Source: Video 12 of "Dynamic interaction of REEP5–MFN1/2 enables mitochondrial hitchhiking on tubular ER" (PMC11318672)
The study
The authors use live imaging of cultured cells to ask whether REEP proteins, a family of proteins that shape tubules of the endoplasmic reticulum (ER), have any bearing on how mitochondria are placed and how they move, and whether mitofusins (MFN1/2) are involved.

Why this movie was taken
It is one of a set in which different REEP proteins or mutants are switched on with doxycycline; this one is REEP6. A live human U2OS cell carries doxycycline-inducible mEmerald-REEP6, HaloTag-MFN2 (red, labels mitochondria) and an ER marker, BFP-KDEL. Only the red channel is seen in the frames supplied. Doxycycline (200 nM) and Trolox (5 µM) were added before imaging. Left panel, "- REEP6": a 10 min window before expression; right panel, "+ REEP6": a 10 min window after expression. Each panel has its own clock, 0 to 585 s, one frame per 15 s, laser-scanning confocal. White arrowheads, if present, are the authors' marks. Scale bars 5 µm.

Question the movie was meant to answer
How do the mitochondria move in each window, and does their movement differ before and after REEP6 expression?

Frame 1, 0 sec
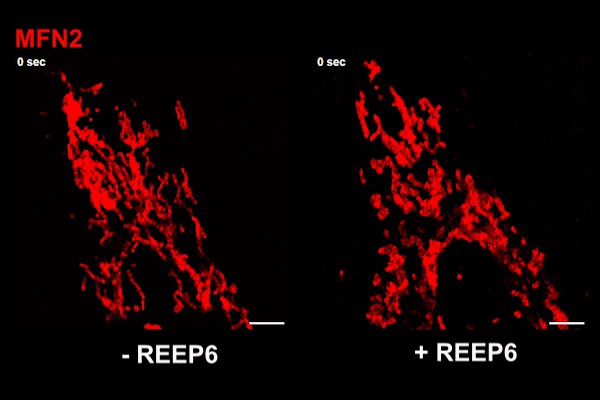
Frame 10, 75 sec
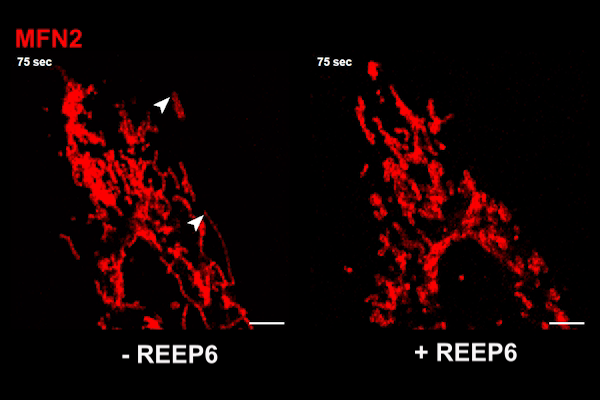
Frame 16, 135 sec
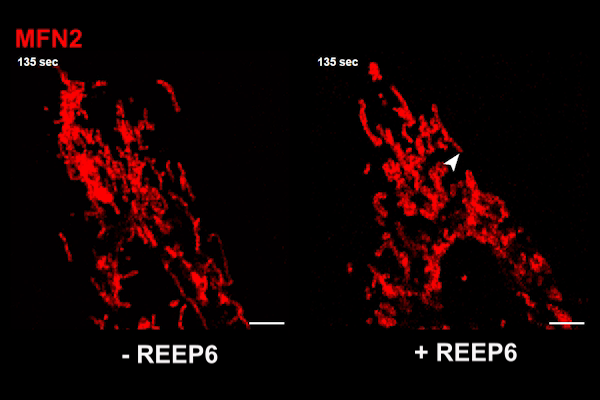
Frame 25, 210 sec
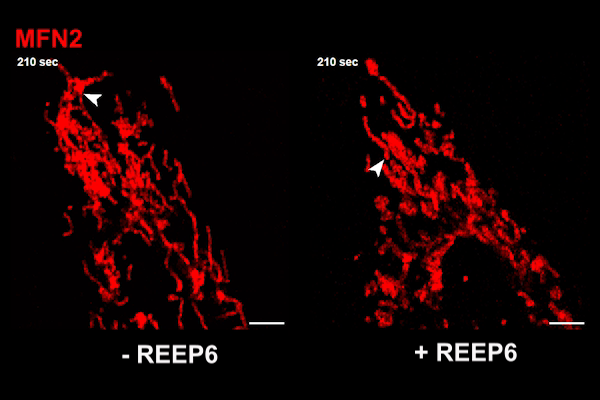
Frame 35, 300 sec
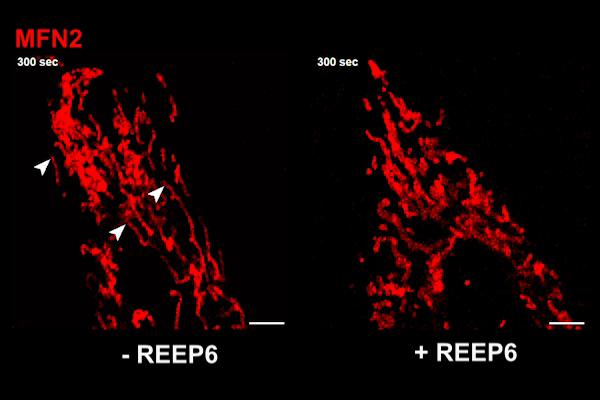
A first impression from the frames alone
After REEP6 expression long runs become rarer, but the remaining runs are as fast and local reshaping continues. Seen: before expression several tips or whole mitochondria jump 4-6 µm in one 15 s step (60-75, 195-210, 300-315, 465-480, 510-525 s). After expression most mitochondria wobble, loop or stretch in place, yet the tubule at 375-405 s still covers about 4.5 then 5.5 µm per step. Known: fast directed runs need motors on microtubules, while wobbling and bending need not. Inference: the limiting step after expression may be starting or sustaining a run (a tether, motor recruitment, or the freedom of a long network to release a tubule) rather than motor speed. There is one cell per window, and time, light and shape differ between windows.

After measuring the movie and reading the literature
REEP6 slightly reduces mitochondrial runs; speed remains untested
The authors plot a small drop in directed mitochondrial movement after REEP6 is switched on in ten cells, but this one-cell movie neither proves the drop nor shows whether the few remaining runs are as fast as before.

Mitochondria in cultured cells mostly wobble and bend, and now and then a tip is pulled several micrometres. The first reader proposed that REEP6 makes such pulls rarer without slowing them, so that starting a run, not motor speed, is limiting.

The tests that would decide this cannot be run here: blind tracking in many cells, imaging every second or two, a doxycycline-only control, and a view of REEP5 or ER contacts. This is one movie of one cell.

The pulls are real. Before expression, tips move 4 to 5.6 µm in one 15 s step at the times named. After expression, one of the two claimed fast steps is clear, 4.5 µm at 375-390 s; the second may join two different tubules. Local reshaping continues, with frame-to-frame overlap of 0.70 and 0.68.

Whether runs become rarer in this cell depends on the measure. Author arrowheads give 10 tracks before and 4 after (p=0.18). End extensions of 2 µm or more number 35 and 34. Those of 4 µm or more are fewer after expression at every threshold, but only 2-4 against 0-1, and one threshold of eight shows a fall at 3 µm (9 against 1). A cruder displacement count goes the other way, 19 against 39; it is prone to edge and focus errors but does not support a fall. The same methods find the obvious rise with REEP5 in Video 10.

"As fast" is untested. Three arrowhead steps of 2 µm or more remain, median 2.7 µm against 3.55 µm for sixteen before, and a 30% slowing would usually be missed. At 15 s per frame, step length also mixes speed with run duration.

The source paper carries the frequency result. Its text says only that REEP6 gave no increase, but Fig. 4M plots a significant fall to about 0.86 in ten cells. Asked why by a reviewer, the authors called it modest and suggested interference with REEP5. REEP6 shows no visible mitofusin binding in Fig. 1, which fits but does not test that idea.

The logic is known too: in neurons, ACBD5 overexpression cut long-range peroxisome runs by 70% without changing their speed.

I conclude that a small fall in run frequency is somewhat likely across these U2OS cells on the authors' plot, is not established by this movie, and is already published. Unchanged speed, the only part left as new, and the cause are both untested.

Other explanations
1. Cell-to-window and author-choice variation, no REEP6-specific effect (30%). For: one cell, wide intervals, arrow-marked counts fall more (10 to 4) than automatic ones (67 to 60), one count rises. Against: Fig. 4M, n=10, one asterisk.
2. Doxycycline, light or hours of imaging (10%). For: doxycycline can disturb mitochondria (PMC5983704, abstract only); 2-5 h between windows. Against: doxycycline is in both windows, and mutant 2 under the same regime shows no fall in V11 or Fig. 4M.
3. Altered geometry. For: less connected network after expression (0.41 vs 0.62), field and focus differ. Against: equal area. Could explain this movie; less easily ten cells.
4. Slower motors or shorter runs. For: shorter right-panel steps (2.7 vs 3.55 µm), >=4 µm extensions 2-4 vs 0-1. Against: one 4.5 µm step. Not excluded.
5. REEP6 as a stronger tether. Against: no detectable MFN binding, reshaping not reduced.

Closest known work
PMC11318672 (source, opened): same experiment; already reports the frequency fall with REEP6 and a candidate cause; no speed.
PMC6307868 (opened), nearest for the mechanism: ACBD5, part of a peroxisome-ER tether, overexpressed in neurons cut long-range peroxisome movements by 70% while average and maximum speed of long-range movers did not differ; the authors infer that entry into transport changes, not motor mechanics. Same logic; different organelle, protein and cell, and there the effect did not need the ACBD5-VAPB interaction.
PMC6201361 (opened): PINK1 or DJ-1 knockdown lowers mitochondrial motility frequency and alters ER contacts; different protein and cell; no speed comparison in the passages read.
PMC8482798, PMC3694133 (abstract openings only): MFN2 loss impairs mitochondrial transport.
PMC5983704 (abstract only): doxycycline and mitochondria.
Left as new: only the untested claim that run speed is unchanged under REEP6.

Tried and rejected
Frame differences: similar in both panels, uninformative. Far-displacement count: weak, because of edge, fragment and arrowhead-masking problems; it ran against the reading (>=2 µm 19 vs 39) and is reported. End-extension count: rerun at eight thresholds with own and equal arrowhead masks; one threshold of eight favours a fall at >=3 µm (9 vs 1, p=0.02), the rest do not, so I did not select it. Author arrowheads alone: unblinded and sparse. Arrow linking error at 510-525 s corrected by hand. Positive control: the counts find the visible REEP5 rise in V10, though its two windows look like different fields. My first draft said automatic counts show at most a slight fall; that was too tidy, and is corrected here.

